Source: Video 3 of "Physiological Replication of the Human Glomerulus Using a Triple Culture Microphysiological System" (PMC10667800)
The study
The authors build a microfluidic model of the kidney's filtering unit in a two-channel chip (Emulate S1), whose channels are separated by a flexible porous membrane (7 µm pores). The top channel is for podocytes derived from human iPSCs. The bottom channel holds a collagen I, collagen IV and fibronectin hydrogel containing primary human glomerular mesangial cells. A hollow lumen is made through the gel, and primary human glomerular endothelial cells are seeded into it. The authors test barrier function, gene expression and protein markers.

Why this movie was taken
It is part of the basic description of the chip, a light microscopy view of the bottom channel. No fluorescent markers; single panel. Not stated: magnification, scale, frame interval, culture day, whether podocytes were already present, and whether changes in view come from moving the stage, refocusing or elapsed time. It should not be assumed to be a time-lapse.

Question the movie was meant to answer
Where are the mesangial and endothelial cells located in the bottom channel, and how are they arranged?

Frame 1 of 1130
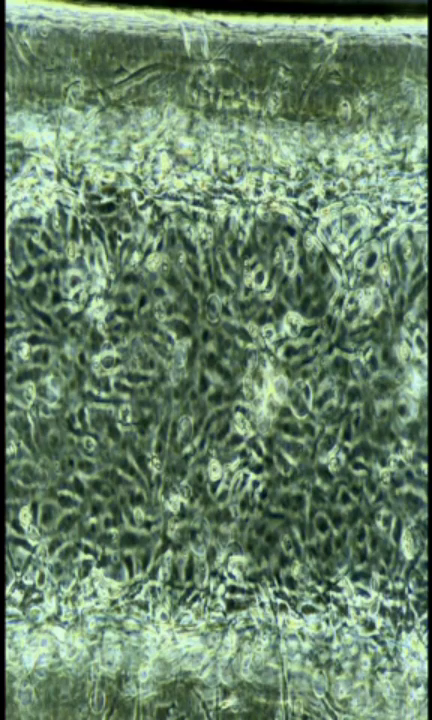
The glomerulus filters blood through three cooperating cell types: fenestrated endothelial cells line the capillary, podocytes cover its outer face across a basement membrane, and mesangial cells hold the loops together in a matrix that they build, and contract to tune the filtering surface. This chip keeps that order, with mesangial cells in a collagen–fibronectin gel around an endothelial-lined lumen and podocytes assigned to the channel above the porous membrane. The movie asks whether the two lower cell types really occupy those places.

The lower channel already holds a dense, living-looking culture. Closely packed, short polygonal to elongated cells tile the broad central band, as expected of a near-confluent endothelium spread on the lumen surface. Along both flanks the cells crowd into bright, overlapping layers, probably where the lumen wall curves up and is viewed nearly edge-on. Outside these, toward the channel wall, long, thin, well-separated cells lie in the gel, a shape and position that fit mesangial cells embedded in matrix. Rounded, refractile cells scattered over the sheet could be loosely attached, dividing or dying cells, or cells at another depth.

These identities rest on shape and position alone, because phase-type contrast stacks several depths and no marker separates the cell types.

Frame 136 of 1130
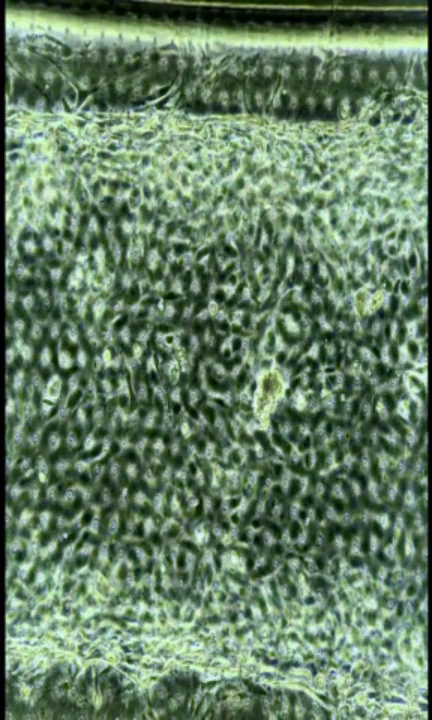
The cells did not rearrange; focus moved from the lower cell sheet to a level near the porous membrane, probably upward, so these differences map depth rather than growth. The polygonal sheet stays put, then blurs out, and a regular lattice of spots replaces it. That lattice also crosses the sparse outer strip, so it is the pore array, not nuclei or a cell pattern.

The pores also show that cell shapes here are distorted. In this chip design, pores are hexagonally packed about 40 µm apart (PMC8400556), but the lattice is stretched about 1.75-fold across the channel. The picture is therefore compressed along the channel, and cells lie more along it than they appear to.

Between the two levels, the cell-rich band widens toward the channel walls and gains a sharp edge of elongated cells running along the channel. This fits the rising wall of a rounded lumen, and supports reading the first sheet as endothelium on the lumen floor. Thin cells outside that edge probably remain in gel, as expected of mesangial cells.

A diffuse bright patch resolves into a compact clump, perhaps aggregated or dying cells near the membrane. Whether small cells around the pores belong to the lumen roof, the gel or the podocyte side cannot be told here.

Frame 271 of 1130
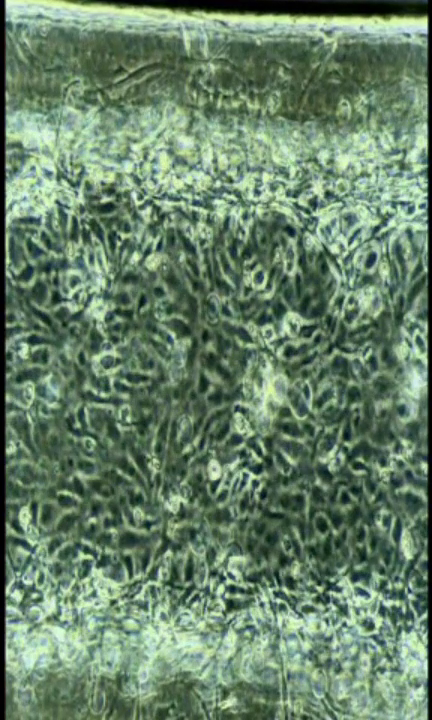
The culture holds its arrangement while focus rests at the membrane, then drops back to the lower sheet, so this is again a pass through depth. It gives the best evidence yet for a hollow lumen. Cells interleaved with the pores blur first. At an intermediate level the centre has almost no sharp cell layer, only scattered rounded cells, and then the dense sheet of polygonal and elongated cells sharpens below. Two cell layers with little between them fit a roof and a floor, although clear gel could look similar.

On the way down, the band of sharp, crowded cells along each flank shifts inward, as expected if cells line a concave wall. The rounded cells sharpen just above the sheet and at least some stay in place, so they are probably loosely attached to it rather than drifting.

In the outer strip, different long, thin cells sharpen at different depths, consistent with mesangial cells spread through the gel. The clump blurs below the membrane, which supports its high position.

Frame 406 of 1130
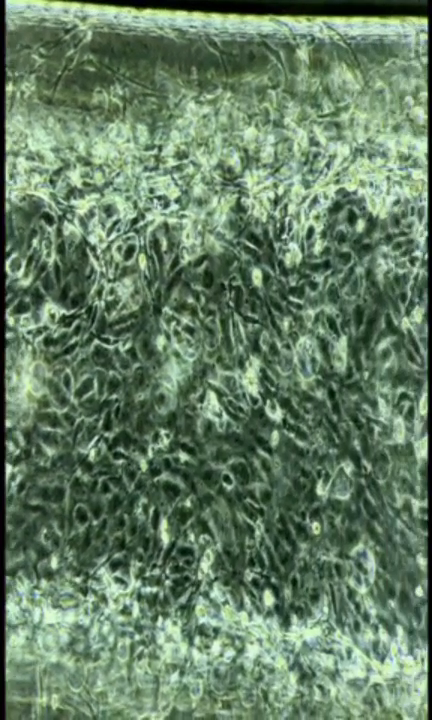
The lower channel keeps its layered plan along its length. After a slight sharpening the cells hold still, and even the rounded ones stay put, which further supports attachment. Then the whole culture, blurred clump included, slides along the channel together, so the stage moved and the cells did not migrate.

The newly exposed stretch repeats the pattern: a near-continuous central sheet, crowded bright flanks, and long, thin, branching cells in the outer strip. This suggests that the presumed endothelial lining and mesangial gel extend beyond one spot. Packing is not uniform, though. Elongated cells form locally parallel streams, and crowded cells reach closer to the channel wall, so the lumen or gel probably varies in shape here.

The streams look steeply oblique, but the picture is compressed along the channel. Once that is allowed for, cell outlines across the sheet run weakly along the channel, on average within about 10° of its axis. Crowding, guidance by the long lumen or earlier flow could each produce this; no flow is shown. Spindle-shaped mesangial cells just beneath the lining could contribute too, so the sheet may not be purely endothelial.

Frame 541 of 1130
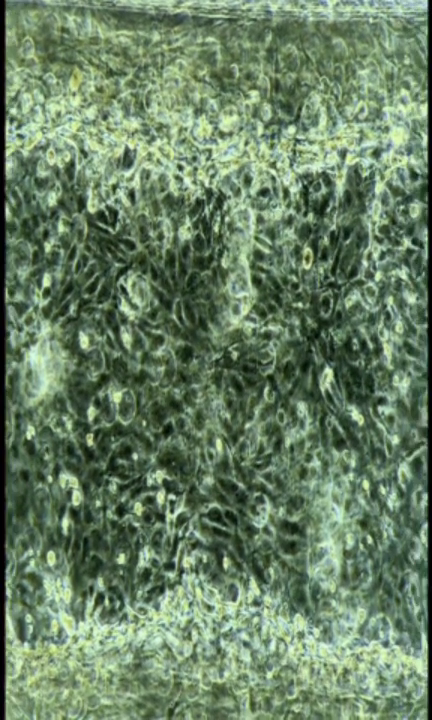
The culture keeps its central sheet and crowded flanks along another stretch of channel, but the lining is less regular here. All cells slide together and then hold their relative positions through a small sideways shift, so this is again stage travel with no visible migration.

Elongated cells in the sheet now fan out from several points instead of running in shared streams. Other confluent spindle-shaped cells form such patterns where differently aligned patches meet; local pulling on the soft gel, perhaps by contractile mesangial cells, could also do it. A compact, whorled cluster and thin-walled round outlines interrupt the sheet, possibly small aggregates and swollen or lifted cells. Hazy patches that travel with it are probably cell clumps at another depth.

One crowded flank bulges inward, which fits an uneven lumen wall. In the outer strip, long, thin cells give way to mostly rounded outlines, so mesangial cells may be distributed or spread unevenly, although a different focal depth relative to the gel could hide them.

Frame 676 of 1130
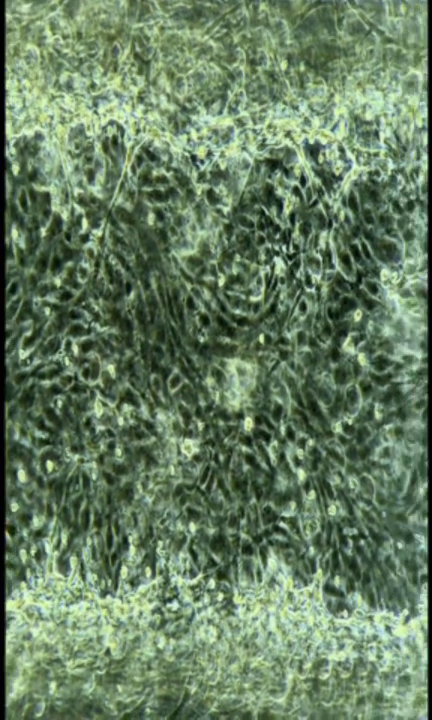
The culture continues as one connected tissue, with a continuous central sheet between crowded flanks along this further stretch. Sheet, flanks and hazy clumps first slide along the channel together, then make only small shared shifts. This is again stage travel, and no cell visibly migrates or divides.

The presumed lining shows more local order here. Elongated cells curve in nested arcs around a pocket beside one flank, next to a stream of parallel slender cells, while shorter polygonal cells fill much of the remaining sheet. Long, straight, partly branching strands run from that flank onto the sheet. They could be stretched cell processes or bundled cells under tension, or ridges in the gel wall. Pulling by contractile mesangial cells could produce both patterns, as could cells following an uneven lumen surface, and the movie cannot separate these.

In the outer strip, long, thin cells reappear among rounded outlines, so the presumed mesangial cells are patchy in distribution or depth rather than absent beyond the previous stretch.

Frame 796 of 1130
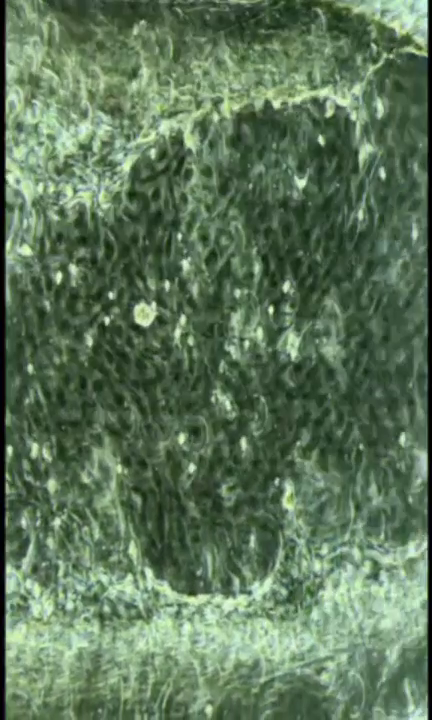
The lumen widens and the gel beside it thins as the stage travels to a new stretch of channel. Cells slide past together, so this is a change of position, not growth or migration. The presumed endothelium stays nearly continuous, and its cells lose most of their preference for the channel's long axis. Many look shorter, but focus softens over this interval, so the cobblestone form of resting endothelium in other cultures cannot be claimed here.

The lumen wall becomes scalloped: cell-lined bays bulge into the gel between inward gel points. The largest is broad, about 350 µm along the channel and 160 µm deep if the pores are 40 µm apart. Fluid displacing unset gel could leave such lobes, or mesangial contraction could have deformed it later; which happened is not shown. Some straight strands fan onto the sheet from one of these points, which favours gel ridges or cells under tension there.

On one side the visible gel strip, with its long, presumed mesangial cells, tapers where the lumen edge meets a curved boundary. That boundary could be the wall of either channel seen through the membrane, so the taper does not show that the gel ends there.

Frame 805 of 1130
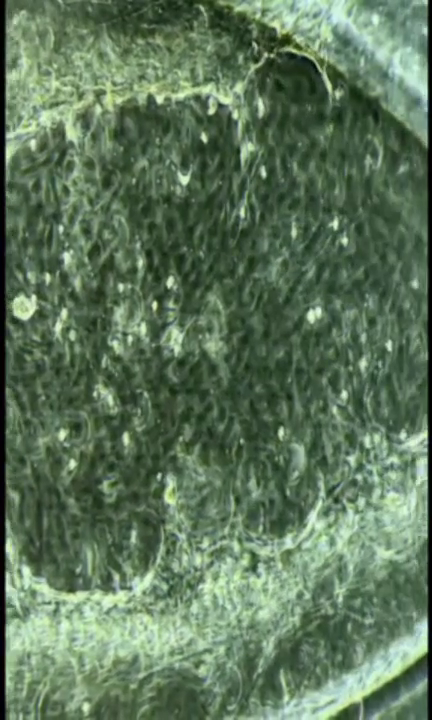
The lower channel reaches the place where the two stacked channels probably begin to diverge. All cells slide along together with no visible rearrangement, so the stage has simply travelled a little further. Boundaries now converge from both sides. Two channels that overlap and then part would give this outline, with one boundary belonging to each, and it need not mean that the lower channel narrows.

On one side, the visible gel strip seems to pinch out at a small, thin-edged arch against its boundary, and beyond it the sheet of short, presumed endothelial cells runs right up to that line. The arch continues the scalloped lumen edge, as a small bay in the gel. Whether the gel truly ends there is uncertain: if the line is the upper channel's edge seen through the membrane, gel and sheet could pass beneath it.

On the opposite side, the gel persists and bends with its wall, which fits a true wall of the lower channel. Long, branching, interlaced cells lie in it, as expected of mesangial cells spread in matrix, while crowded cells edge its scalloped lumen face.

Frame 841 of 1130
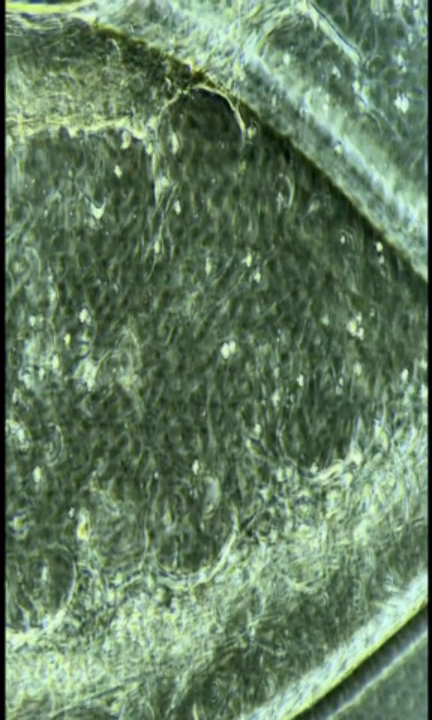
The mesangial gel continues past the line that seemed to end it. All cells slide along together, pause, then shift sideways together, so the stage moved and the culture did not. The shift uncovers more of the area beyond the line, where crowded, slender cells carry on from the gel strip on the near side. The line crosses this cell-rich bank obliquely without interrupting it. It is therefore probably the upper channel's edge, seen through the membrane as that channel turns away, and gel and cells of the lower channel pass beneath it.

Where the presumed endothelial sheet meets this line there is then no contact with a bare wall and no evidence of lost gel. Beyond the line, rounded refractile bodies resemble those on the sheet before it, as expected if the lumen continues, with a straight cord or ridge near the gel bank.

The opposite gel bank slants with its own wall. Slender cells crowd its lumen face, and deeper ones radiate from a few nodes, as contractile mesangial cells pulling on collagen might, although overlapping processes could look alike.

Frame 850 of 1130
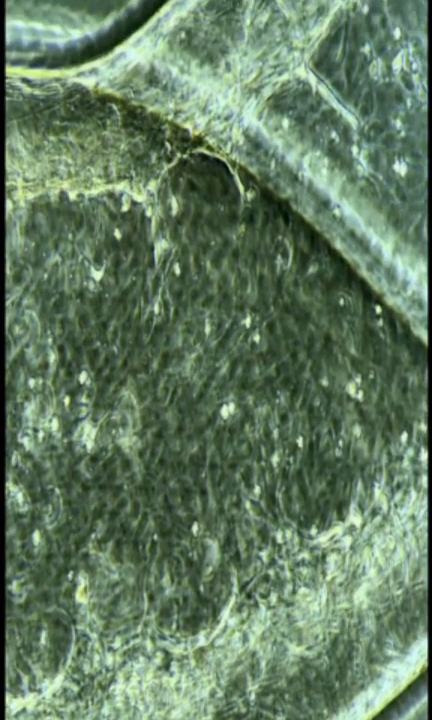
The lower channel's gel bank follows an outer wall that bends away, and the lumen continues beside it. All cells shift sideways together with the arch and gel unchanged, so this is stage travel. It uncovers this second curved wall, with a cell-rich wedge inside it. Slender cells crowd into streams in the wedge, and these run on from the gel strip on the near side of the oblique line. The wedge is therefore probably the same mesangial bank turning with its channel.

The bank's inner edge forms the arch, crosses beneath the line, makes a second shallow bay and ends in the straight, bright ridge. Such a scalloped edge with an inward cord matches the bays, gel points and strands seen earlier in the main channel. Beyond the ridge lies a flatter sheet with faint cell outlines, most simply the lumen lining of this lower-channel branch.

This fits the point where the two channels diverge: the lower one turns with its gel, and the line across it marks the upper channel parting the other way. There is no need to invoke podocytes or cells that crossed the pores.

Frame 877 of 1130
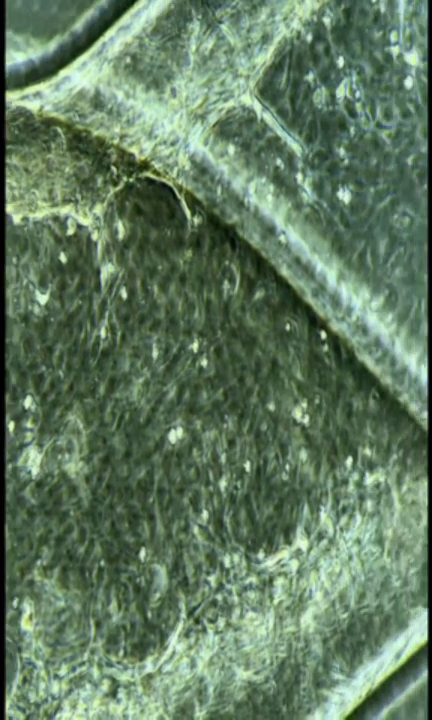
The lumen does not taper here; the upper channel's edge and the far gel bank only converge in projection. The whole culture slides, holds still, then slides again with the arch, ridge and attached rounded cells in fixed relation, so the stage moved and no cell visibly migrated. In the newly exposed stretch, the far bank slants until it nearly meets that edge, leaving a narrow wedge of presumed endothelial sheet on the near side. The sheet is not confined to the wedge, because cells at a similar level continue on the other side of the edge.

Faint, evenly spaced texture over the near-side sheet may be blurred membrane pores, so apparent regularity of its cells could partly reflect them.

Across the edge, the layer continues past the ridge as a broad sheet with polygonal outlines and scattered refractile cells, much like the lining in the main channel. Its extent and its junction with the gel bank favour the lower channel's lumen lining over podocytes, although nothing marks the cells.

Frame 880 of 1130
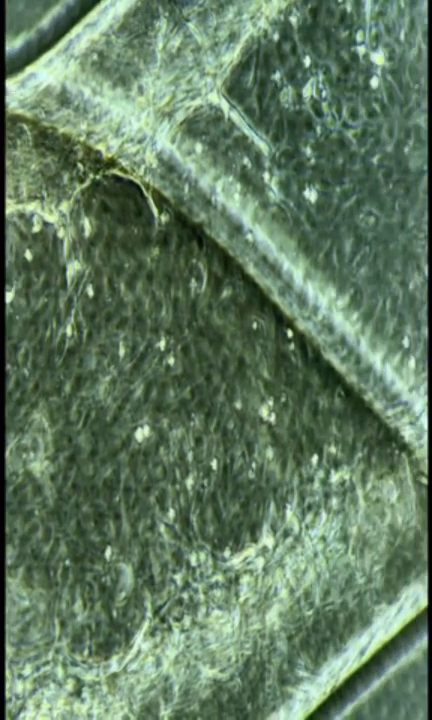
The far gel bank now reaches the upper channel's edge in projection, so the visible wedge of near-side sheet closes. The arch, ridge and rounded cells all slide together by a small amount, so the stage moved and no cell visibly migrated. The movement uncovers the tip of the wedge, where crowded cells of the bank run up to the edge beside a thin, curved line that resembles the margin of the arch.

The two structures most likely cross at different depths: the gel bank lies in the lower channel, while the edge belongs to the upper channel above the membrane. The corner is then an overlap, not a blind end of the lumen, and the sheet between arch and corner is not a stretch of wall stripped of gel.

The thin curved line could be another scalloped margin of the gel or a fold in it; this small shift cannot tell which.

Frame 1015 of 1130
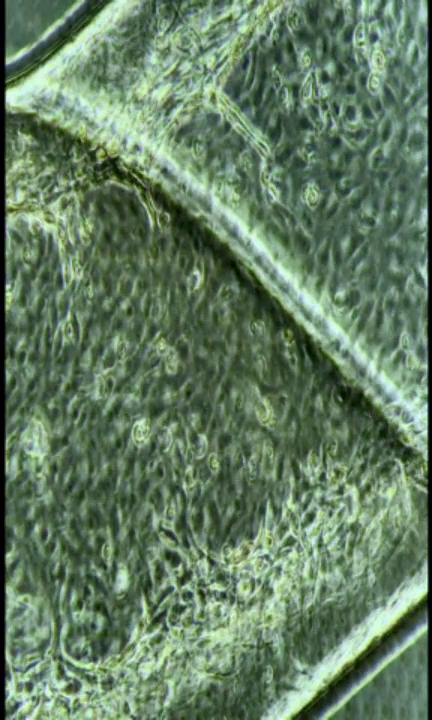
The lumen lining of the lower channel continues beneath the upper channel's edge. The culture holds still at first, then focus passes through it without any cell migrating. On both sides of the edge, a near-continuous sheet of polygonal to spindle-shaped cells sharpens at the same time, and then softens again together. Cells on the two sides therefore lie at about one depth, below the membrane, as expected of one endothelial floor running into the lower-channel branch. The ridge sharpens with them, so it belongs to this level too.

The gel bank resolves at about the same level into a mesh of branching, interlaced cells. This fits mesangial cells linked through matrix, with endothelial cells probably mixed in at the lumen face. Slender cells in the near-side sheet are clearer than before, so its earlier cobblestone look came at least partly from soft focus.

Rounded cells change from compact bright spots to ringed outlines in place, which suggests that they sit on the sheet at a slightly different depth. Membrane pores outside the channels remain out of focus here, so the sheet seen now is the floor rather than the roof.

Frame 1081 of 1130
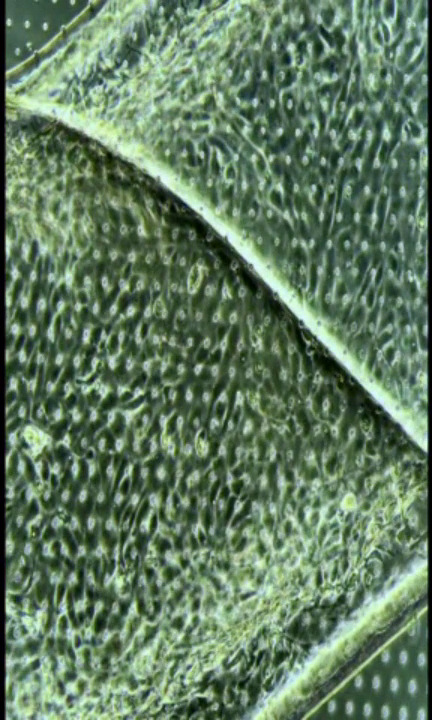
The lower channel carries cells at the membrane level as well as on its floor, on both sides of the upper channel's edge; focus moves up through depth while nothing visibly migrates. Pores sharpen across the whole field, even where no cells lie. The floor sheet, rounded cells and arch blur, and polygonal to elongated cells sharpen among the pores. The upper channel's edge becomes a thin, sharp line at this level, as expected of a wall that starts at the membrane and rises from it.

The crowded cells of the gel bank sharpen progressively nearer the outer channel wall, again fitting a concave lumen flank, with presumed mesangial cells in the remaining gel.

Beyond the edge, where the upper channel has probably turned away, ridge and floor cells fade before slender cells sharpen with the pores. Those upper cells should then lie beneath the membrane, as a roof to the lumen, and similar cells on the near side could be roof too. There, podocytes above the membrane cannot be excluded. In a small patch outside the lower channel, probably under the upper channel alone, the pores look bare, so the movie gives no sign of a podocyte layer.

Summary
This chip copies the lower part of the glomerular wall: endothelial cells should line a lumen inside a gel in which mesangial cells live, below a porous membrane. The movie surveys a settled culture; no cell visibly migrates or divides, and frame numbers are not culture times.

Focus passes through depth around frames 136–271, separating cells among the membrane pores from a dense sheet below, with little sharp cell material between, as a hollow lumen would show. Stage travel (about 371–880) then follows the near-continuous sheet between crowded flanks, with long, branching cells in the gel outside. The pore lattice shows that the picture is compressed about 1.75-fold along the channel. Allowing for this, cell outlines run weakly along the channel through most of the survey and lose that preference toward its end, where the gel face is scalloped (796–805).

The last stretch is probably where the two channels diverge. A line that first looks like a bare wall is probably the upper channel's edge, because gel and sheet continue beneath it (841–1015). Refocusing (880–1081) brings the floor sheet on both sides of it into focus together, then cells at the membrane.

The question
The movie answers mostly, by position. Presumed endothelial cells form a near-confluent sheet on the lumen floor (frames 1, 406, 1015), climb its flanks, and probably cover a roof near the membrane (136–271, 1081). Presumed mesangial cells lie outside this lining as long, branching, more separate cells in the flanking gel (1, 406, 805), some at different depths (271). This arrangement follows the lower channel into its branch (841–1015), with gel of uneven thickness.

Position and shape alone support these identities here. The paper's own confocal stack, Video S2, supports the plan: VE-cadherin-stained cells line the side walls, floor and roof around an empty centre, and SMA-stained cells lie in the flanking gel. It also shows SMA-stained cells among or next to the floor and roof sheets, so the sheet here should not be assumed to be purely endothelial. This movie cannot prove flow through the lumen. It shows no clear podocyte layer, but cannot exclude podocytes where the channels overlap.

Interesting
1. The gel face changes from fairly even to scalloped, with bays hundreds of micrometres long and cords reaching onto the sheet (676–850). Mesangial support may therefore differ in thickness from place to place, making chip-wide barrier readings an average. The shape is clear; its cause is not. Imaging the gel and both cell types from lumen formation onward would separate displaced gel from later contraction.

2. Cells lie weakly along the channel, but locally form streams, fans and arcs (406–676). Guidance by the lumen, earlier flow, crowding or mesangial pulling could each do this. I am fairly sure of the patterns and unsure of the cause. Static against perfused chips, gels without mesangial cells and bead-based traction mapping would separate these.

3. Cells sit among the pores even where the upper channel has probably turned away, while a small patch probably under the upper channel alone has bare pores (1081). This favours a lumen roof beneath the membrane over podocytes above it. I am fairly sure of the two depths and less sure of the patch, which is small. Podocin and CD31 stacks on both sides of the membrane would decide.

